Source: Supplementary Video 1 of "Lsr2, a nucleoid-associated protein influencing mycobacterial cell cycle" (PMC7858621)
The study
The authors use time-lapse fluorescence microscopy and other single-cell methods in Mycobacterium smegmatis, a rod-shaped bacterium that elongates at its tips, to ask what the nucleoid-associated protein Lsr2 does in living cells.

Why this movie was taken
To follow fluorescently tagged Lsr2 alone and alongside markers of other cell components. Four strains, none deleted for lsr2, grow under optimal conditions. Top left: Lsr2-mTurquoise2. Top right: Lsr2-mCherry with HupB-EGFP (chromosome marker). Bottom left: Lsr2-mTurquoise2 with DnaN-mCherry (replisome marker). Bottom right: Lsr2-mCherry with ParB-mNeonGreen (oriC/segrosome marker). Colours follow the printed labels: Lsr2 magenta-red, HupB and ParB green, DnaN cyan; they are display colours, not always the fluorophore's own. The blue background is probably the transmitted-light image (not stated). One image every 10 min; printed clock 0 to 600 min. Scale bars 5 µm.

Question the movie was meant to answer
Where is Lsr2 in the cell during the cell cycle, does its distribution change, and how does it relate in position to the chromosome, replisome and segrosome markers?

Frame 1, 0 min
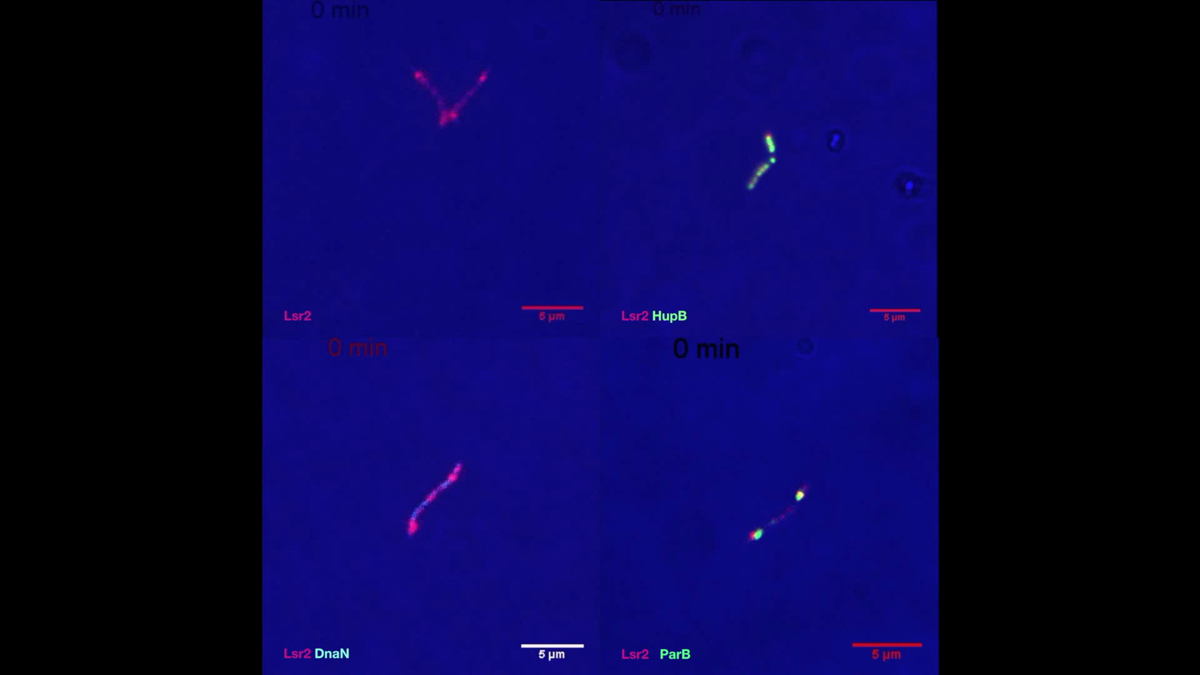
Mycobacterium smegmatis builds new wall at its poles, so its chromosome has to be copied, separated and kept compact inside a rod that lengthens from its tips. Lsr2 binds AT-rich DNA, bridges distant segments and silences genes, and is often compared with H-NS of other bacteria (PMC8125055). HupB coats the chromosome more generally, DnaN (the sliding clamp) gathers where DNA is being replicated, and ParB loads around parS near oriC to form the segrosome. The movie asks whether Lsr2 follows any of these through the cell cycle.

At the start, Lsr2 is already unevenly distributed. In the Lsr2-only strain it concentrates at the outer ends and the junction of a V, with fainter signal along the arms. The V is probably two sisters still hinged after division. HupB marks beaded nucleoids with a gap between them, while Lsr2 is strongest at one outer end, so it does not simply copy the DNA distribution. ParB forms two foci about 4 µm apart, either the already separated origins of one cell or one origin in each of two sisters not yet parted; Lsr2 overlaps one and lies just poleward of the other. DnaN is spread between the terminal Lsr2 clusters without a clear focus, so active replication cannot be judged yet.

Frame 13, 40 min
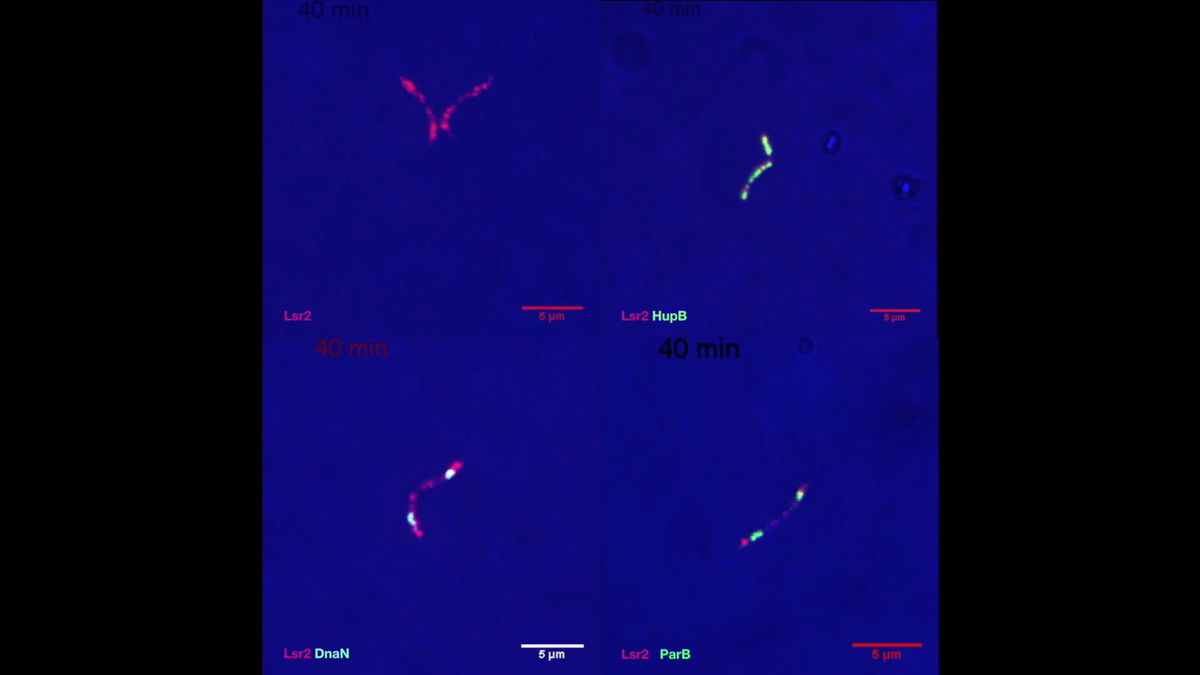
Both halves of the DnaN strain have started copying DNA. The diffuse clamp gathers into one compact focus per half by 10 min and stays there, probably because newly fired forks load clamps locally. Each focus sits just inward of a terminal Lsr2 cluster, so Lsr2 borders the replisome more than it coincides with it. By 20 min this rod bends sharply between the foci, probably as two sisters snap apart at a finished septum.

In the ParB strain, one segrosome draws inward from the polar Lsr2 cluster and is two-lobed by 40 min, suggesting its origin has just been duplicated and is separating. The other still partly overlaps Lsr2, so their association is loose. The paired response makes two joined sisters more likely here than a single cell.

Lsr2 at the hinge of the V resolves into two cell ends, supporting the sister reading, while the lengthening arms carry several Lsr2 clusters. In the longer HupB-marked cell, Lsr2 now lies partly between HupB beads.

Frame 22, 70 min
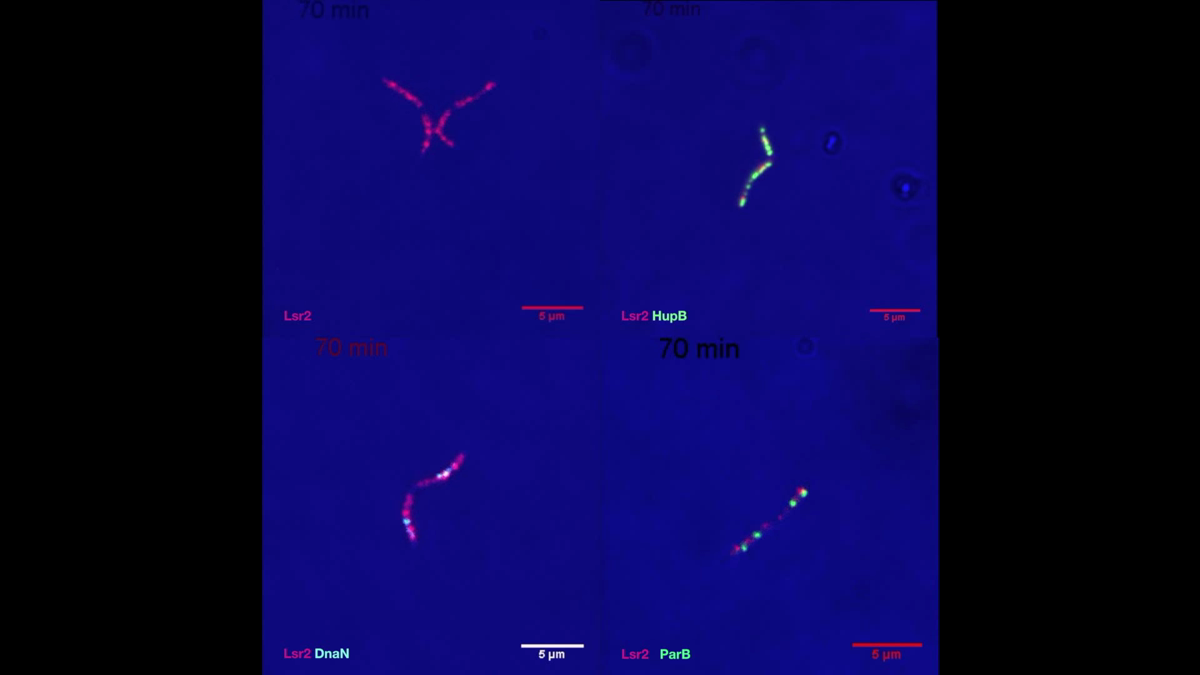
The cells are now moving their copied origins apart, and Lsr2 is spreading from its polar clusters along the lengthening chromosomes. In the ParB strain, the two-lobed segrosome separates fully by 50 min and the other splits by 60 min. By 70 min each pair is roughly 1-1.5 µm apart, confirming the earlier duplication reading. One segrosome of each pair stays near the outer pole while its partner lies inward, probably drawn by ParA. Lsr2 now also lies between the separating foci, so it does not simply travel with oriC. Two sisters remain likely, but one cell re-initiating before division is not excluded.

DnaN loses its compact foci, stretching and then breaking into several weaker spots by 70 min, probably as sister replisomes separate on the expanding DNA. Lsr2 clusters now flank and intermix with them.

In the Lsr2-only strain, the bright terminal cluster resolves into a string, and the inner ends grow past each other, making an X. HupB also becomes more beaded as its upper cell elongates.

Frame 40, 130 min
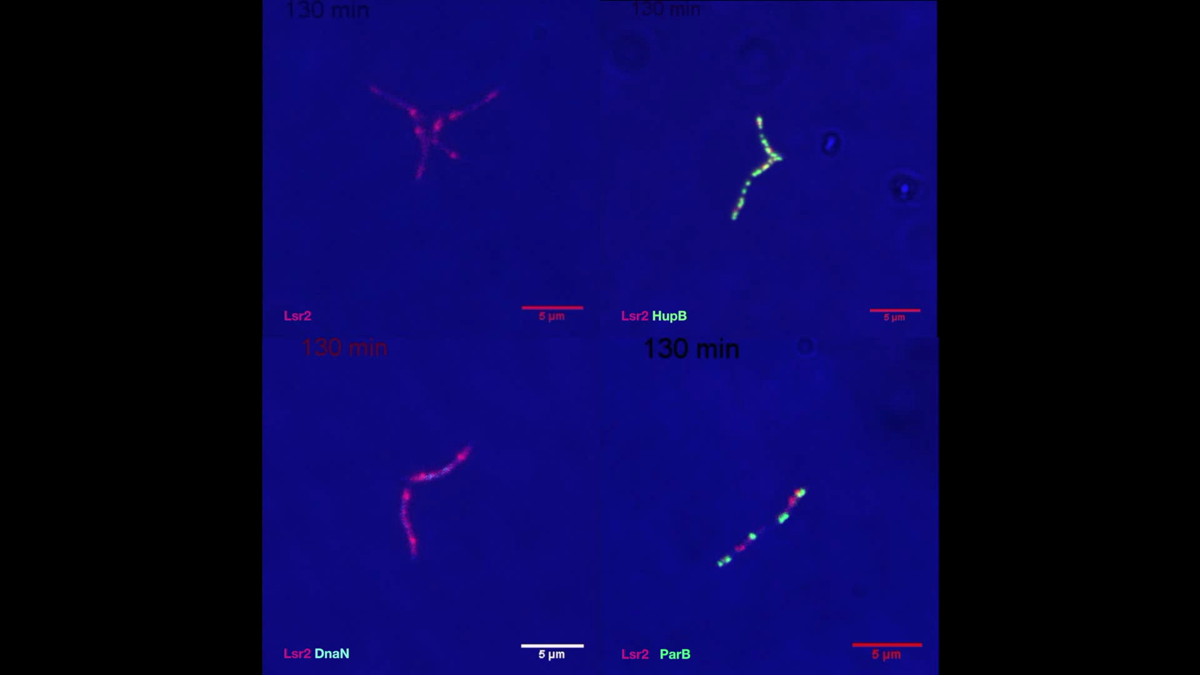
The cells finish sorting their first pair of origins. In the ParB strain, the segrosomes of each pair move from about 1-1.5 to 2-3 µm apart. In the lower half, the outer segrosome passes the polar Lsr2 cluster by 90 min, leaving Lsr2 between the origins. Lsr2 also becomes prominent between the other pair, so it probably marks chromosomal regions that lag behind oriC. By 120-130 min several segrosomes, including the lower outer one, stretch or show two touching lobes. Their parts do not move apart, so this need not mean that the origins have been copied again.

DnaN's breakup at 70 min did not end replication: compact foci return, shift inward, split and partly re-merge, as replisomes often do in M. smegmatis (PMC6761567). By 130 min they give way to weak diffuse signal, consistent with termination after roughly two hours, with Lsr2 clusters at both ends of each half.

HupB beads spread along the lengthening cells, with Lsr2 interspersed. The Lsr2-only strain dims and shows fewer clusters at 130 min, but a single frame could reflect focus.

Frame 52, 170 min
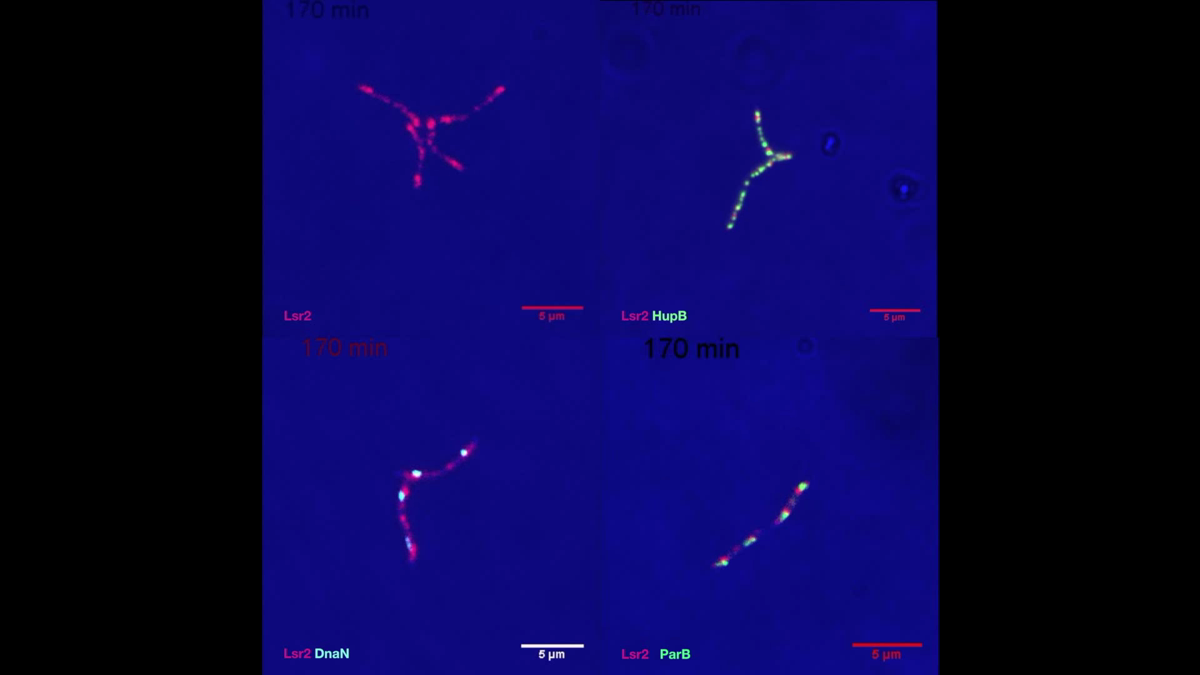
The cells are probably dividing their DNA into two sister chromosomes per half, then starting to copy each one. In the DnaN strain, the clamp stays diffuse for about 20-30 min, supporting termination at 130 min; such pauses averaged 27 min in another DnaN-mCherry strain (PMC6761567). A compact focus returns near the hinge in the lower half by 160 min; by 170 min each half has two foci near opposite ends, so the new rounds start only loosely in step. Each focus lies beside or over an Lsr2 cluster, repeating the arrangement at the first initiation.

In the ParB strain, the lower outer segrosome is a single focus again at 140 min, and several segrosomes lengthen or become lobed by 160-170 min, again without separating. The Lsr2 between the origins divides into clusters closer to each segrosome, probably as the lagging chromosome regions separate.

The Lsr2-only strain regains its signal, so the earlier dimming was not a loss of Lsr2, and its outer ends brighten. HupB-marked DNA fills a pole lengthening past the junction.

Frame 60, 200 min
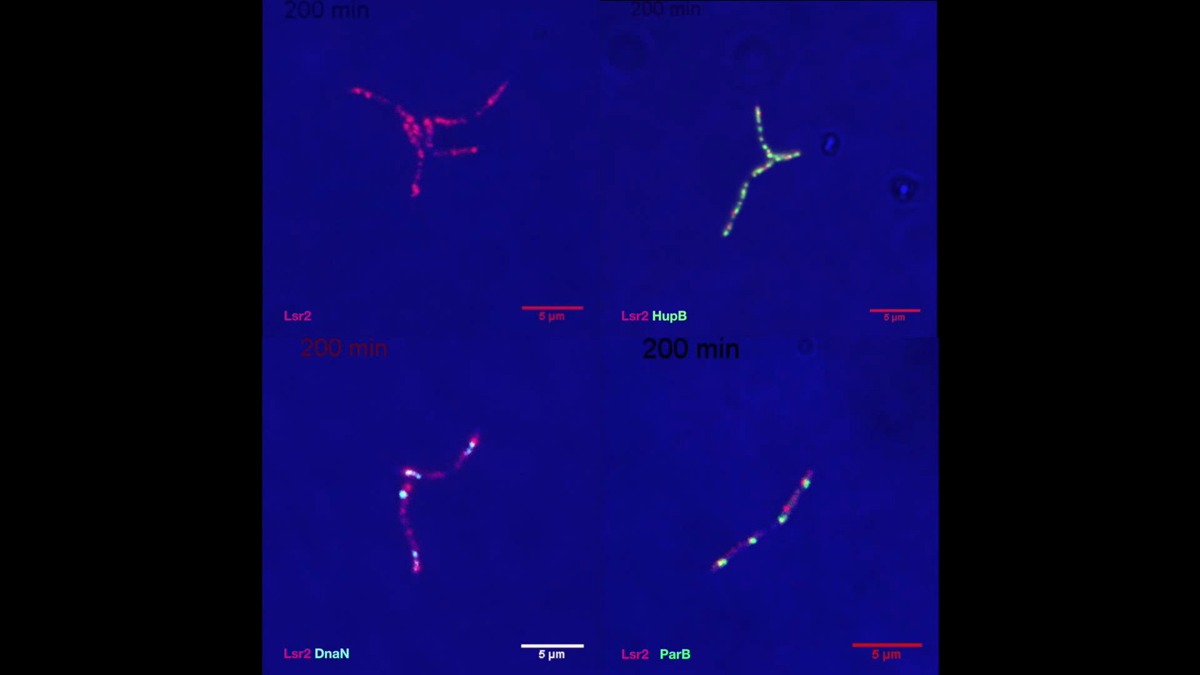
The DnaN strain continues copying its chromosomes, and most of its replisomes open up. The clamps near the outer end and the hinge of the upper half stretch from single foci into doublets by 190-200 min. In the lower half, the outer clamp alternates between one focus and two. The hinge focus there stays compact although it appeared first, so splitting does not simply track replisome age. Sister forks probably drift apart on DNA that Lsr2 still borders.

In the ParB strain, the outer segrosomes reach the tips around 180 min, then lie slightly inward with Lsr2 poleward of them, resembling the start of the first round. Segrosome lobes come and go, so the shapes at 170 min did not establish origin duplication.

Lsr2's terminal cluster spreads along one arm in the Lsr2-only strain. Another arm swings about 40° by 190 min, through division hinging or pushing by neighbours. In the HupB strain, the pole past the junction advances about 1 µm with HupB-marked DNA and Lsr2 extending behind it.

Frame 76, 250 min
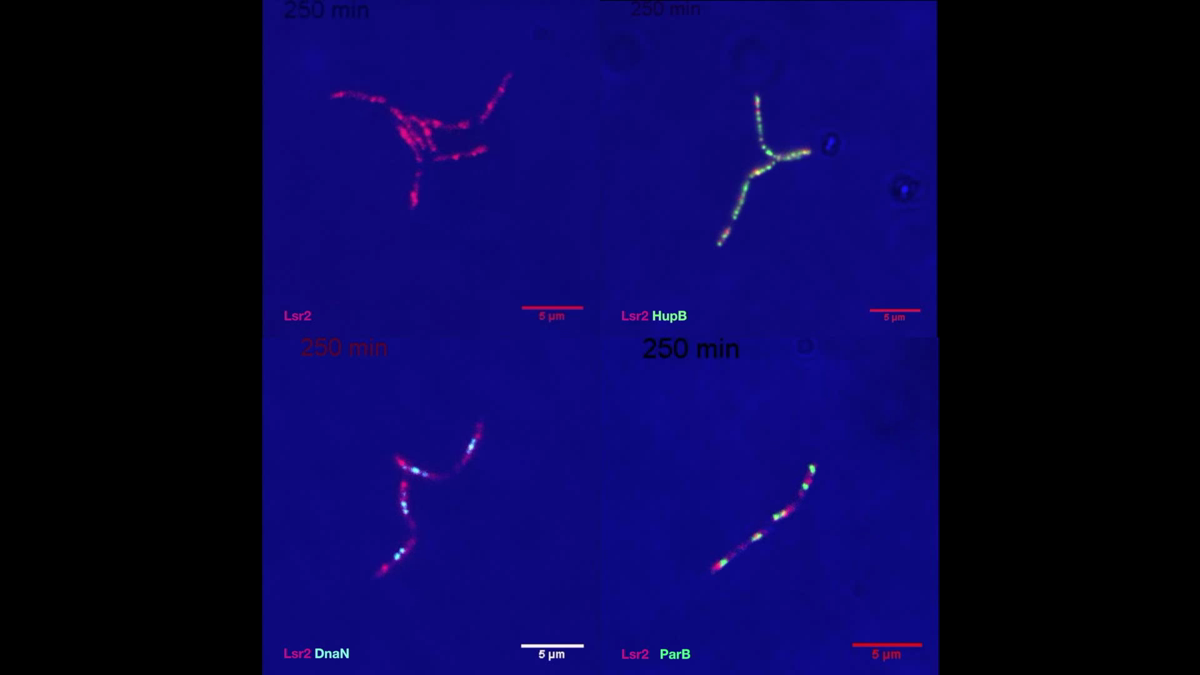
The cells are carrying a second round of replication through what looks like their next division. The lower half of the DnaN strain starts to kink near its middle at 240 min and bends sharply by 250 min, resembling the earlier snap and probably marking two sisters parting at a septum. Replisomes lie on both sides of the bend, so each sister would inherit a chromosome already being copied.

All four replisome groups have moved inward from the cell ends, leaving Lsr2 clusters poleward of them. The compact hinge focus has now also spread into a row, so it was delayed rather than different.

In the ParB strain, the upper outer segrosome becomes lobed at 240 min and separates into two foci about 1.4 µm apart by 250 min, now good evidence for origin duplication. One reaches the tip, with Lsr2 between them. The lower outer segrosome separates only briefly.

In the Lsr2-only strain, Lsr2-poor gaps separate the outer arms from the inner cells, probably between separated nucleoids.

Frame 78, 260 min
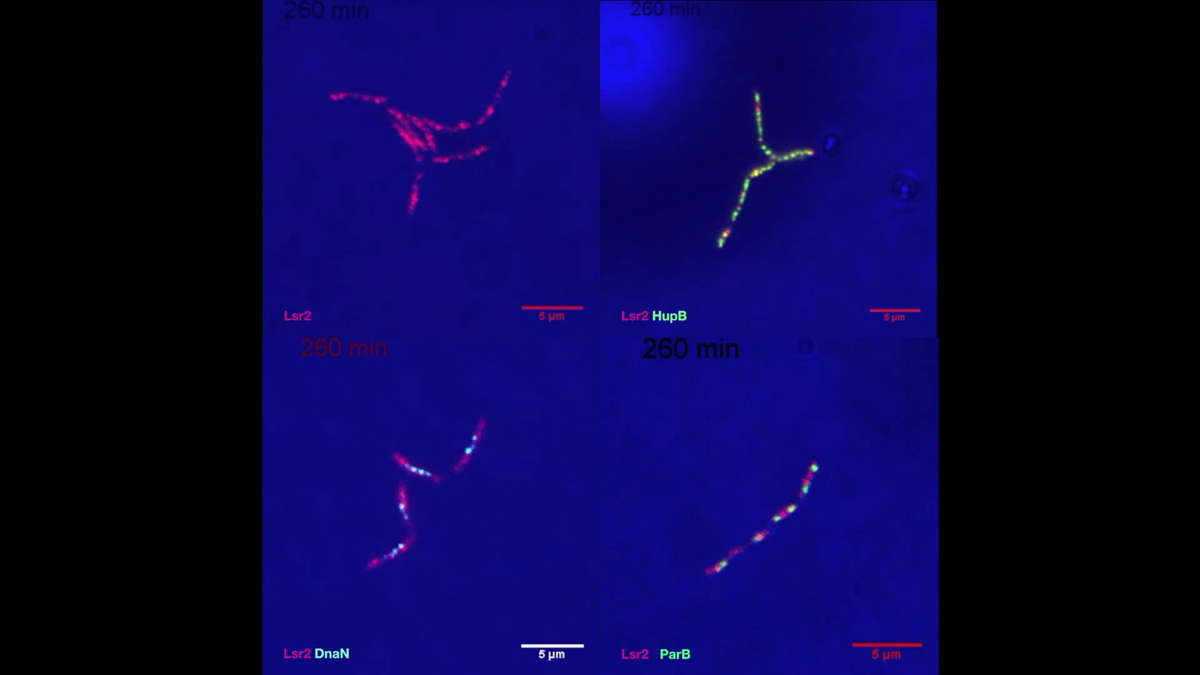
The cells now carry their second replication round across a second division. In the DnaN strain, the lower half folds further as its outer cell swings outward. The upper half has been curving around an Lsr2-poor gap since about 190 min and now looks more like two straight segments meeting at an angle. This change is gradual rather than a snap, so sisters are probably parting there too, but the moment is not visible. Clamps remain in the middle of all four units with Lsr2 toward both ends, so each apparent daughter inherits a replicating chromosome.

In the ParB strain, the upper outer origins move from about 1.4 to 1.7 µm apart, and the neighbouring inner segrosome now separates into two foci about 1.2 µm apart. Lsr2 lies between both pairs, as it did in the first round, probably on DNA that lags behind oriC. The two lower segrosomes are only lobed, so the four origins are not synchronised.

HupB and Lsr2 share a persistent gap near the longer cell's outer end, probably between nucleoids.

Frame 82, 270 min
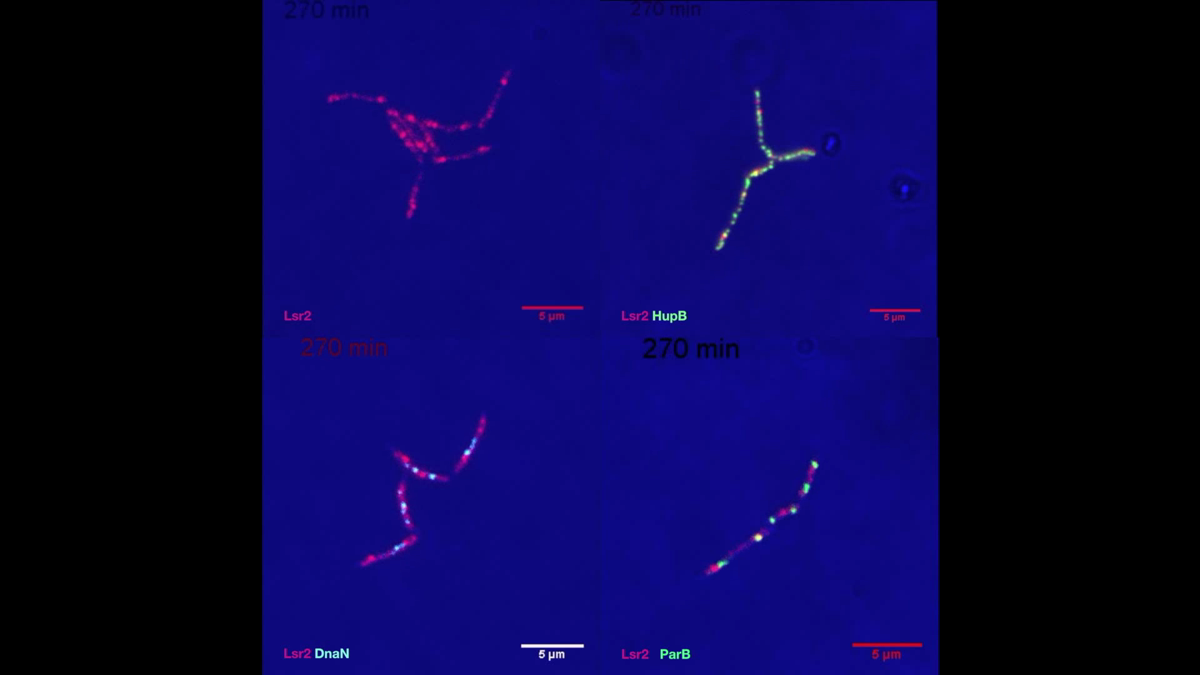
The cells keep pulling their newly copied origins apart, and the upper half of the ParB strain is ahead. Its inner segrosomes move from about 1.2 to 1.7 µm apart in 10 min, nearly catching up with the outer pair, which stays at about 1.7-1.8 µm. Lsr2 still lies between both pairs. Neither lower segrosome separates. The outer one has a strong Lsr2 cluster poleward, while the inner overlaps Lsr2 almost completely, so Lsr2's position relative to ParB probably depends on how far segregation has gone.

In the DnaN strain, the inner unit of the upper half turns its clamp row into two main spots about 1.4 µm apart with Lsr2 between them, probably as forks or sister replisomes separate. The other units keep clamps mid-cell, so replication continues. The outermost lower sister swings slightly further out.

The HupB gap near the longer cell's outer end narrows, making a boundary between nucleoids less certain. The Lsr2-only strain's clusters look sharper among the packed inner cells, but focus could explain that.

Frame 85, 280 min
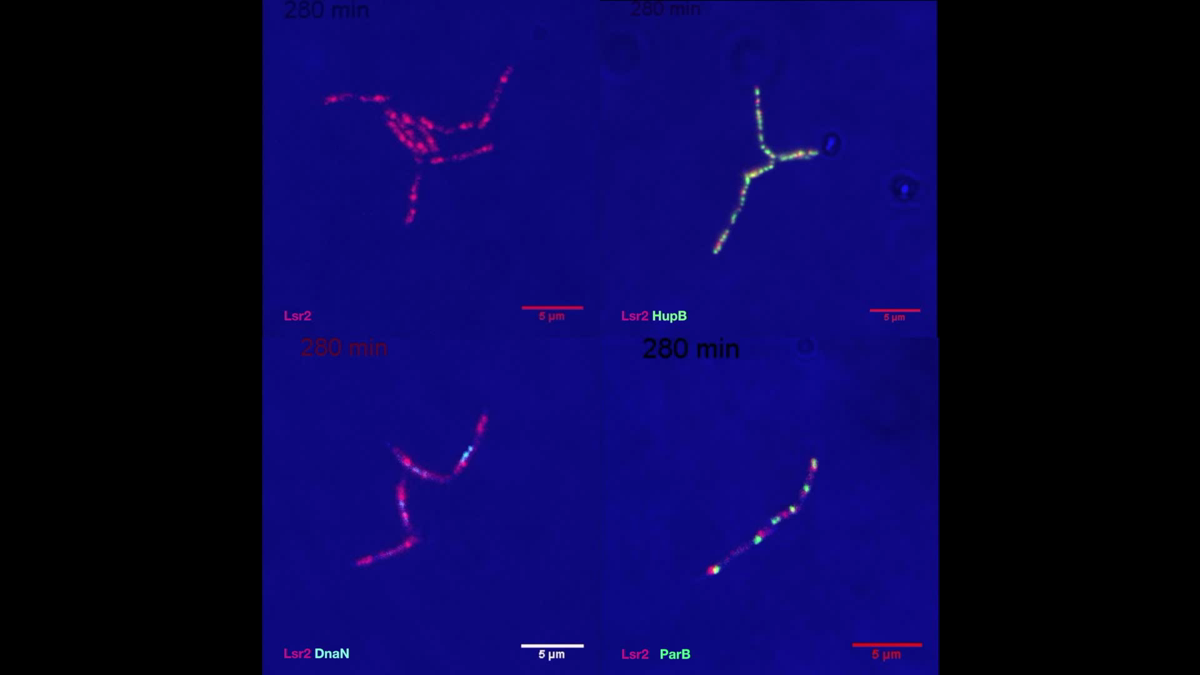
Three of the four units in the DnaN strain seem to be finishing their second round of replication. The clamp weakens and turns diffuse in the inner upper unit and both lower ones, while the outer upper unit keeps compact mid-cell foci with Lsr2 on either side. Termination would free the clamps, and 110-120 min after the foci at 160-170 min matches the first round. A focus shift could contribute, but would have to spare one unit, so the next frames must confirm it. The inner upper unit's two spots at 270 min were therefore probably late replisomes.

In the ParB strain, the lower origins remain unseparated. The outer segrosome moves about 0.6 µm poleward to touch Lsr2, while the inner one now lies beside Lsr2 rather than on it, so their contact is transient. The upper pairs make no clear further progress.

The outer arms in the Lsr2-only strain lengthen by a few tenths of a micrometre, consistent with tip growth. The HupB gap reopens, so its width alone is a poor guide to nucleoid separation.

